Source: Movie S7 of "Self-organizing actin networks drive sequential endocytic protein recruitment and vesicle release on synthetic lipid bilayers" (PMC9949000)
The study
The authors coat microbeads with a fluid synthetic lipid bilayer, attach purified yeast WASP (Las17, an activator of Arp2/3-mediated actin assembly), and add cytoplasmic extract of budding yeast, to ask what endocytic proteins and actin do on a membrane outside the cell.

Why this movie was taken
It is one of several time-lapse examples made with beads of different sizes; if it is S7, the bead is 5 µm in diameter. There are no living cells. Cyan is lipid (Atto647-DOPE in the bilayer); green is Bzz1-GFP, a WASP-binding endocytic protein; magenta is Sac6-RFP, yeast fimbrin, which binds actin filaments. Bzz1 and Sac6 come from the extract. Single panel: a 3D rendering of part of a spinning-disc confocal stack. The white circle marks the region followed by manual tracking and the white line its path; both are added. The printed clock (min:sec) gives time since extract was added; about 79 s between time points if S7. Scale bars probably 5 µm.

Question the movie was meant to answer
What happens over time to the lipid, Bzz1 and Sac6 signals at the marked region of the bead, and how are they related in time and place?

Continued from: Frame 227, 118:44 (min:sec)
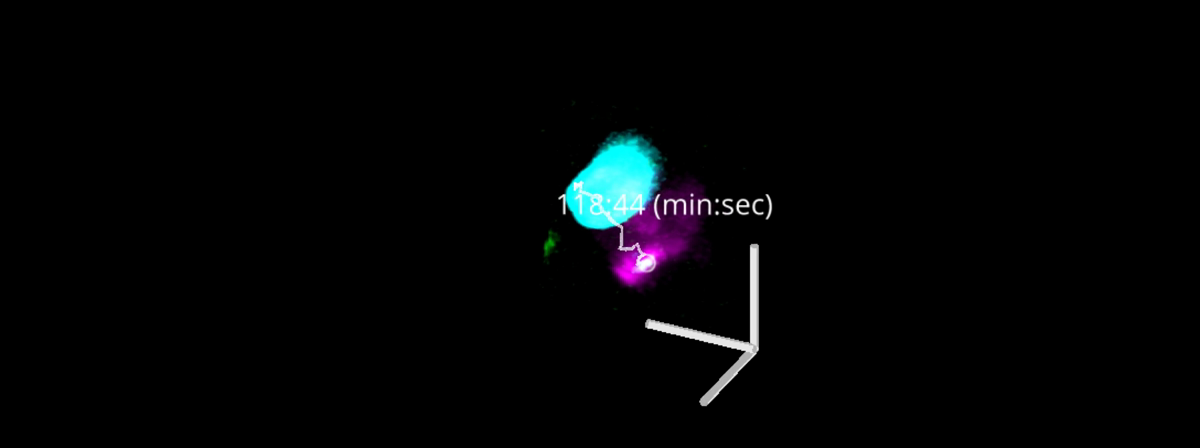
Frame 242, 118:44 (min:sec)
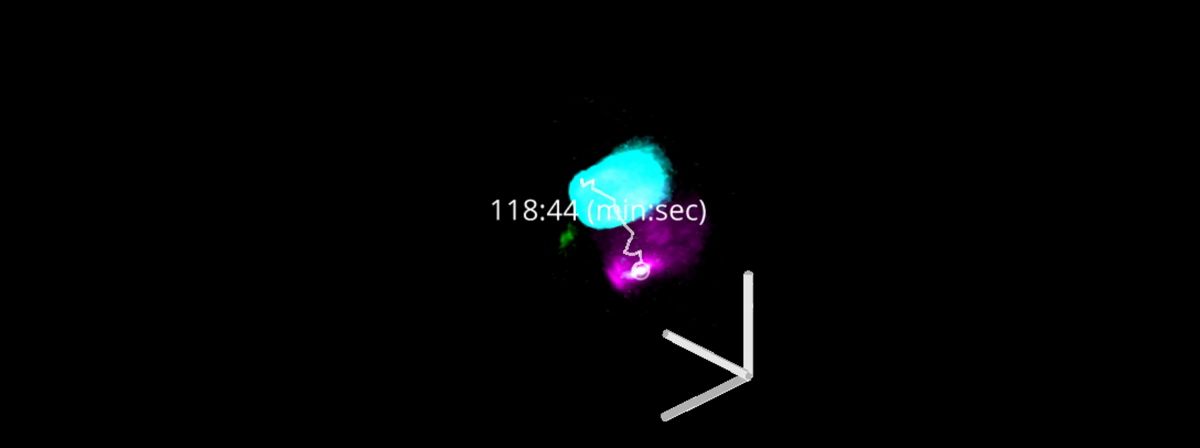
The system is still held at 118:44 and only the viewpoint turns, so the Sac6 that fans out beneath the bead is existing network seen more broadly. This fimbrin-bound actin now forms a continuous wedge, faint and broad along the bilayer and dense at its outer end around the displaced lipid. That weakens my earlier picture of fresh, dense actin at the membrane thinning outward. The outer density could instead reflect local assembly, perhaps by Las17 carried out with the lipid, or compaction and stronger crosslinking there.

The lipid spot lies roughly two micrometres from the bead margin, if the bars are 5 µm. Its pale extension toward the dense clump looks longer and persists through the turn, favouring membrane drawn into that actin, although overlap could still contribute. A faint lipid-like speck also appears in the gap, possibly a small fragment or part of a tether, but no continuous strand joins spot to bead, leaving scission undecided. The Bzz1 speck stays detached.

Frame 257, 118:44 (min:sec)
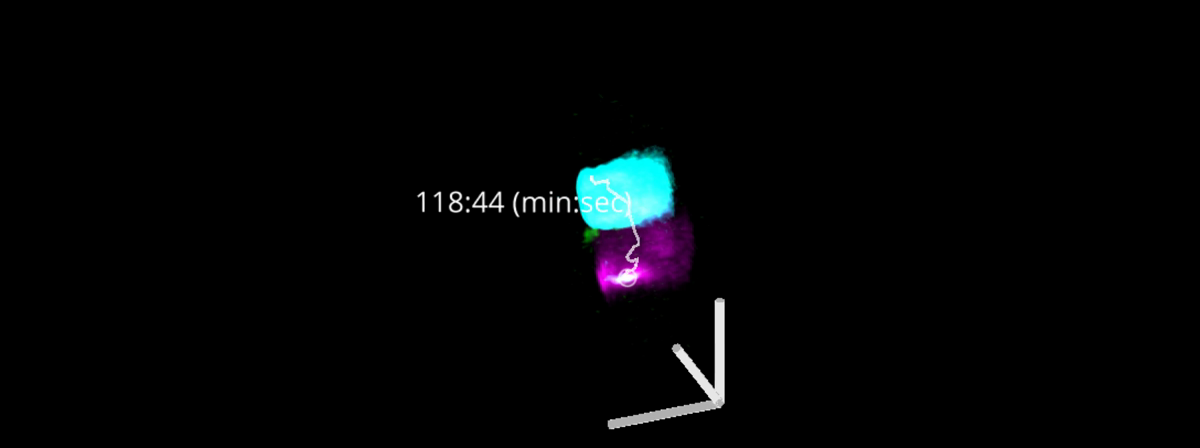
The system is still held at 118:44 and only the viewpoint turns, so the Sac6 network's squarer outline and the Bzz1 speck's contact with the bead margin are projection, not actin remodelling or recruitment.

The displaced lipid lies about 2 micrometres from the rendered bilayer, if the bars are 5 µm. Fimbrin-bound actin fills that space, faint near the bead and densest around the lipid, so the actin and membrane remain closely associated far from the original surface. Las17 carried out with the lipid could sustain assembly there, but Las17 is not labelled.

Lipid and Sac6 again end along similar straight sides, probably the stack's cut faces, and the pale extension runs roughly between them. Axial blur could therefore create it, so I was too ready to call it drawn-out membrane. The faint lipid-like speck now sits to one side of the gap, making it a less likely piece of a straight tether. Scission remains undecided.

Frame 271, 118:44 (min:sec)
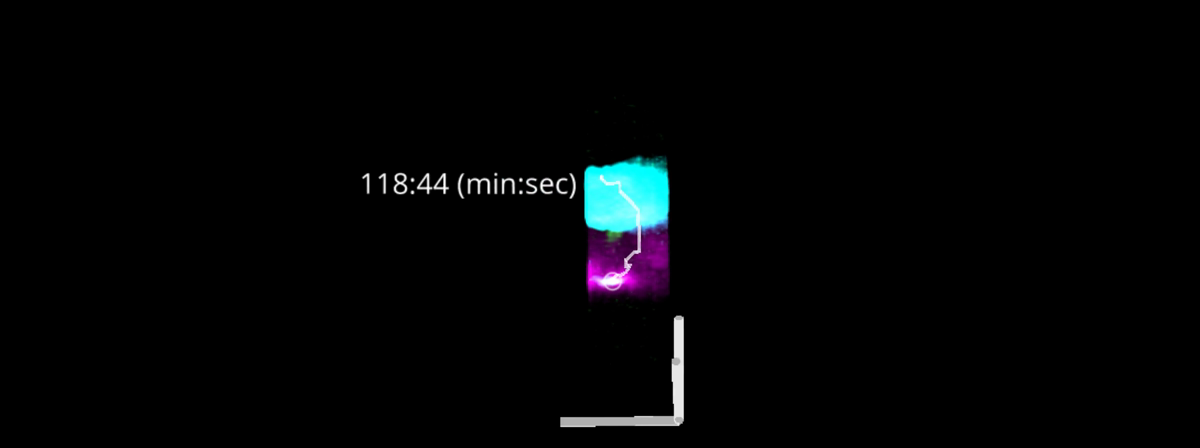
The system is still held at 118:44 and only the viewpoint turns, so the Bzz1 speck has not been recruited into the actin. It now lies over the Sac6 between bead and displaced lipid, but earlier angles showed it apart from the network, so this overlap is projection.

Bilayer and fimbrin-bound network now end together along two straight, parallel sides, which strongly supports reading these as the faces of the partial stack. The dense Sac6 clump meets one face, so the actin there probably continues beyond what was rendered. The pale extension runs almost straight from the displaced lipid toward that face, probably along the depth axis, which favours axial blur over drawn-out membrane.

The lipid stays about 2 micrometres from the rendered bilayer if the bars are 5 µm. This bead is probably the 2 µm one in the series, since it renders about half as wide as a 5 µm bead in a companion movie. Both look larger than nominal, so blur and display gain spread the bilayer outward and the true gap is probably wider. Sac6 still fills the gap without a visible lipid strand, leaving scission undecided.

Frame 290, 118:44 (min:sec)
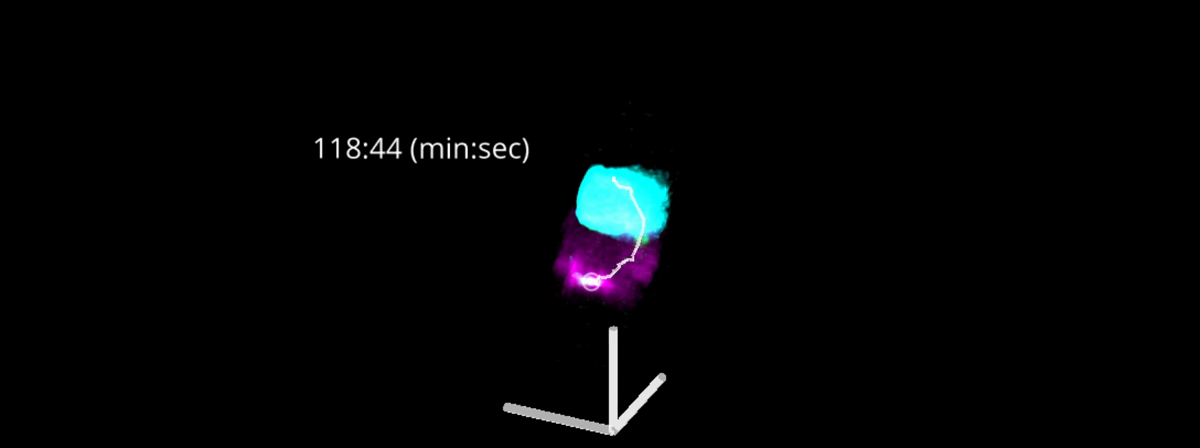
The system is still held at 118:44 and only the viewpoint turns, so the Sac6 that broadens beside the bead is existing network uncovered, not new actin. Fimbrin-bound actin now extends along the bead's flank as well as outward to the displaced lipid, with uneven, weaker patches on the other side. This fits a broad network fed by several Las17-bearing sites.

The pale extension tilts with the turn and stays roughly parallel to the scale bar that appears to mark depth, strengthening axial blur over drawn-out membrane. A faint lipid-like sliver reappears in the dense Sac6 clump, running across that direction. Axial blur explains it less easily, so a little membrane may lie there, although it sits at the stack's cut face and could be an edge effect.

The Bzz1 speck slides along the bead margin instead of moving with the displaced lipid, confirming that it is a separate object. Sac6 still fills the gap without a resolved lipid strand, leaving scission undecided.

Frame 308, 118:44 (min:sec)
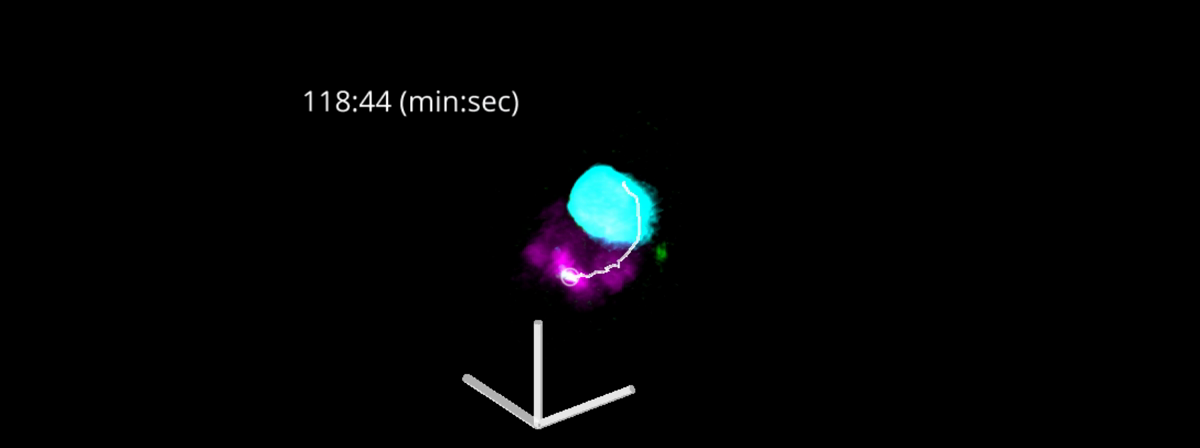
The system is still held at 118:44 and only the viewpoint turns, so the fimbrin-bound actin is not breaking up, although separate patches are now easier to see. Several denser Sac6 lobes flank the displaced lipid in a rough arc facing the bead, joined by fainter Sac6 and with weaker signal toward the bilayer. One possibility is that the early patches were carried outward together as sparser network assembled behind them at the Las17-bearing membrane. Local assembly or crosslinking in the lobes would also fit, since one time point shows no turnover.

The lipid spot becomes more compact and its pale extension shortens along with the bar that appears to mark depth, further favouring axial blur. The lipid-like sliver is reduced to a faint speck set apart from the spot, perhaps a small membrane fragment. Sac6 fills the gap without a resolved lipid strand, so scission remains undecided. The Bzz1 speck swings clear of bead and network, confirming that its contact was projection.

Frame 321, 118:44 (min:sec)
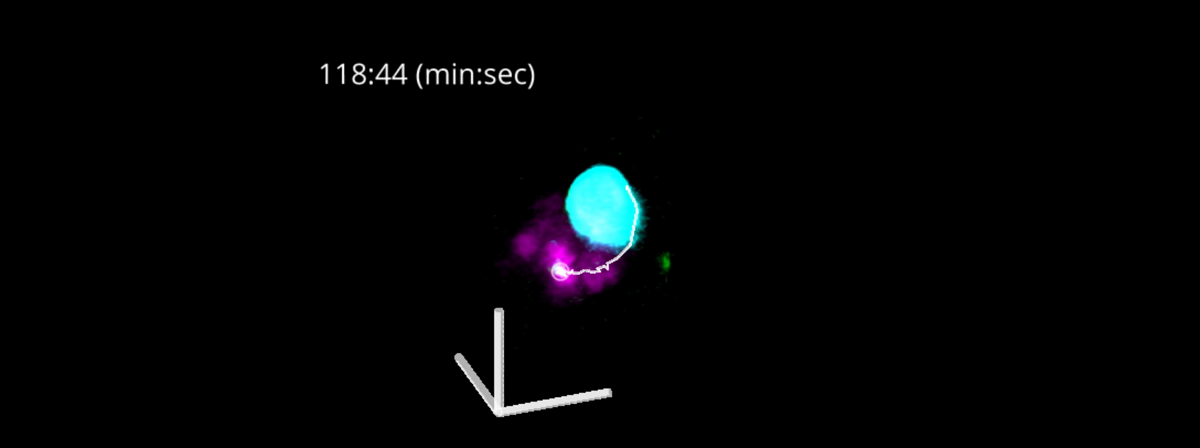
The system is still held at 118:44 and only the viewpoint turns, so the lateral Sac6 lobe is not detaching from the dense actin, and the Bzz1 speck is not drifting away from the bead. The bar that appears to mark depth shortens further, bringing the view closer to the imaging plane. Here the fimbrin-bound actin still forms an arc of lobes joined by faint Sac6, which strengthens the reading of several merged assembly sites over a chance alignment of lobes.

The tracked path follows the bead margin and then leaves it in a sweeping curve, so the displaced lipid probably travelled around with the turning bead while actin carried it outward. It remains roughly two micrometres from the bilayer, if the bars are 5 µm, without a resolved tether, so scission is undecided.

The bilayer's ragged fringe narrows as the depth axis foreshortens, which makes axial blur or a cut face likelier than the loose membrane I first suggested.

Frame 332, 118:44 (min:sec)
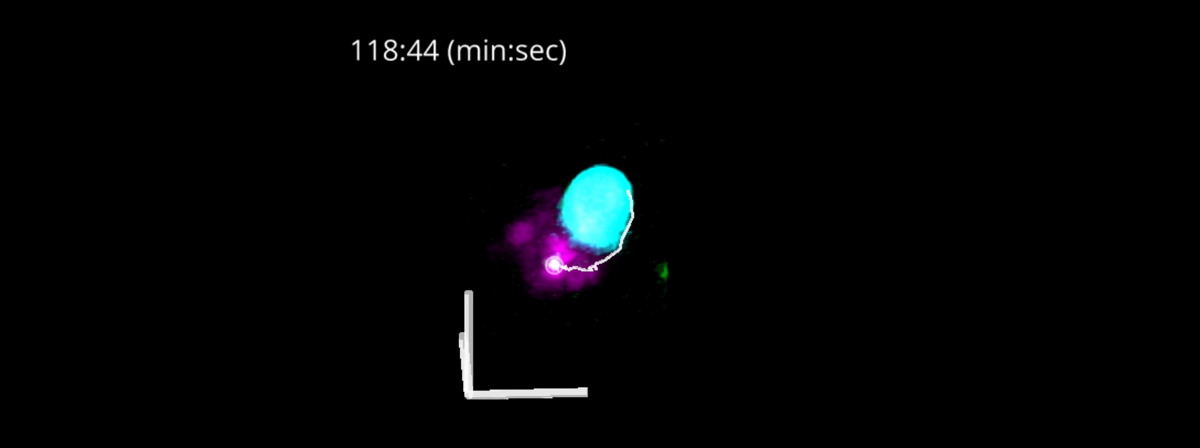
The system is still held at 118:44 and only the viewpoint turns, so the slightly narrower gap between displaced lipid and bead is foreshortening, not membrane being drawn back. The lipid remains a compact spot at the outer side of the densest Sac6, and fimbrin-bound actin still fills the space to the bilayer without a resolved lipid strand. Membrane and actin therefore stay closely associated away from the bead, while tether or scission remains undecided.

The lateral Sac6 lobe stays distinct, but those on the other side blend more into the central mass, so how many assembly sites merged cannot be counted reliably. The bilayer's side fringe almost disappears as the bead's long dimension lines up with the projected depth bar, further supporting axial blur over loose membrane. The Bzz1 speck stays detached, and Bzz1 at the white spot is unresolved.

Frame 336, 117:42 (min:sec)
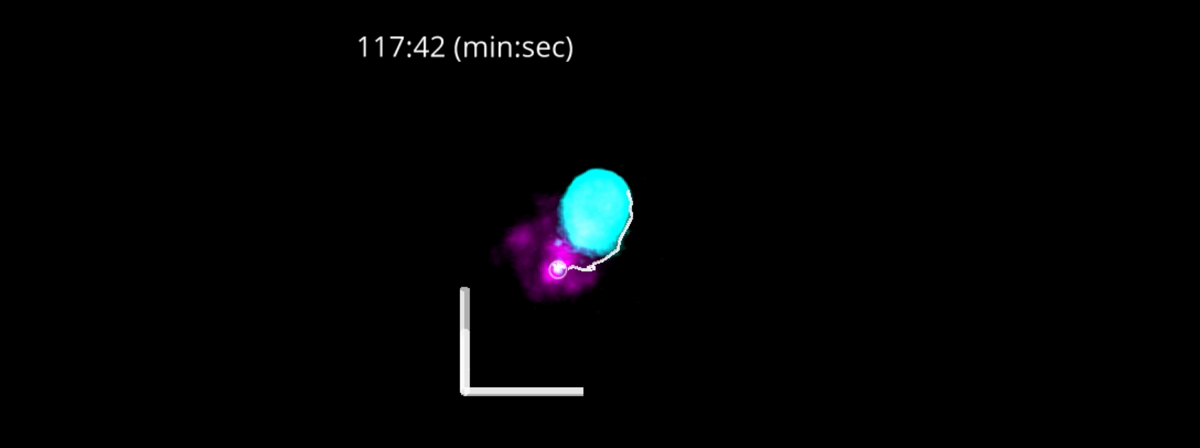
The clock has stepped back from 118:44 to 117:42 at almost the same viewing angle, so this pair shows real change, to be read in reverse. Over that minute, in forward time, the displaced lipid and nearby Sac6 patches shift slightly together around the bead, the lipid by about 0.2 micrometres if the bars are 5 µm. Its wide gap from the bilayer barely changes, so the fimbrin-bound network is probably carrying embedded membrane along as a unit rather than pulling it rapidly outward.

At 117:42 a second lipid-rich speck is clear in the Sac6 between the marked spot and the bead. It is fainter at 118:44 and shifts in step with the marked spot, which favours a real membrane piece in the network, though no strand links it to either side.

The marked spot is partly violet here and becomes uniformly white by 118:44. More lipid, Sac6 or Bzz1 could explain that. The detached Bzz1 speck is absent at 117:42, so it is probably passing debris.

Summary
Las17 on a fluid bilayer activates Arp2/3 in yeast extract. Branched actin forms, fimbrin (Sac6) binds it, and the network displaces membrane without a living cell. At 90 min Sac6 is already a bright patch on the bilayer about a micrometre from the marked site, and it reaches the site by 92–94 min. Lipid bulges there at about 98 min, forms a compact spot at the bead margin by 102 min, and lies outside it by 104 min. From about 111 min the Sac6 patches form a broad, one-sided network. By 118:44 the lipid lies within dense Sac6, about two micrometres from the rendered bilayer in the widest views if the bars are 5 µm. Interval and bead size fit the study's 2 µm bead rather than a 5 µm one, and the bead renders wider than that, so the true gap is probably larger. Growth at the bilayer probably carried membrane outward while the bead turned, but actin turnover was not measured.

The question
The movie answers this partly. Lipid and Sac6 are clearly linked: Sac6 is present before lipid moves, lipid separates beside it (98–104 min), and the two stay together as the spot moves outward. At 107 min the densest Sac6 lies between lipid and bead; later it surrounds the lipid. This order fits actin-driven displacement but does not prove cause. Sac6 does not mask lipid here, and the turned views show a gap almost free of displayed lipid. This favours a detached vesicle, as the study's movie titles say, but a tether below detection cannot be excluded. Bzz1 is only partly answered. It appears briefly as a thin arc on the bilayer at 95–96 min, and again at 112 min, away from the marked site. At the spot it is unresolved, because lipid plus Sac6 alone would look white. Saturated lipid can hide it: in a companion movie without labelled lipid, Bzz1 coats the whole bead before Sac6 patches spread.

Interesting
1. At 118:44 Sac6 is densest around the displaced lipid, not at the bilayer. Las17 carried out with the lipid may sustain local assembly, or the actin may be compacted or more crosslinked there. In cells the Las17 complex stays at the base of the invagination [PMC10011730], so its place here needs a test. The pattern is fairly sure, the cause is not. Label Las17 and photobleach labelled actin to find where new subunits enter.

2. The marked site and the main Sac6 patches sweep a little over 110 degrees around the bead between about 96 and 104 min, then only about 35 degrees by 118:44, as the network becomes one-sided. Uneven actin growth may turn the bead until the network is mostly on one side; drift or flow could too. Moderately sure of rotation, unsure of cause. Track fiducials on the bead with Arp2/3 active or inhibited.

3. A second lipid speck, seen from about 111 min, moves with the marked spot at an almost fixed distance of just over a micrometre, while some dense Sac6 lobes hold little visible lipid. More than one piece of membrane is probably carried, and coupling may vary between sites. Moderate confidence for the speck, low for the coupling. Loose lipid also drifts past once (116–117 min), so use continuous tracking, dimmer lipid labelling, full stacks and varied Las17 density; photobleach the spot, since recovery would suggest a tether.

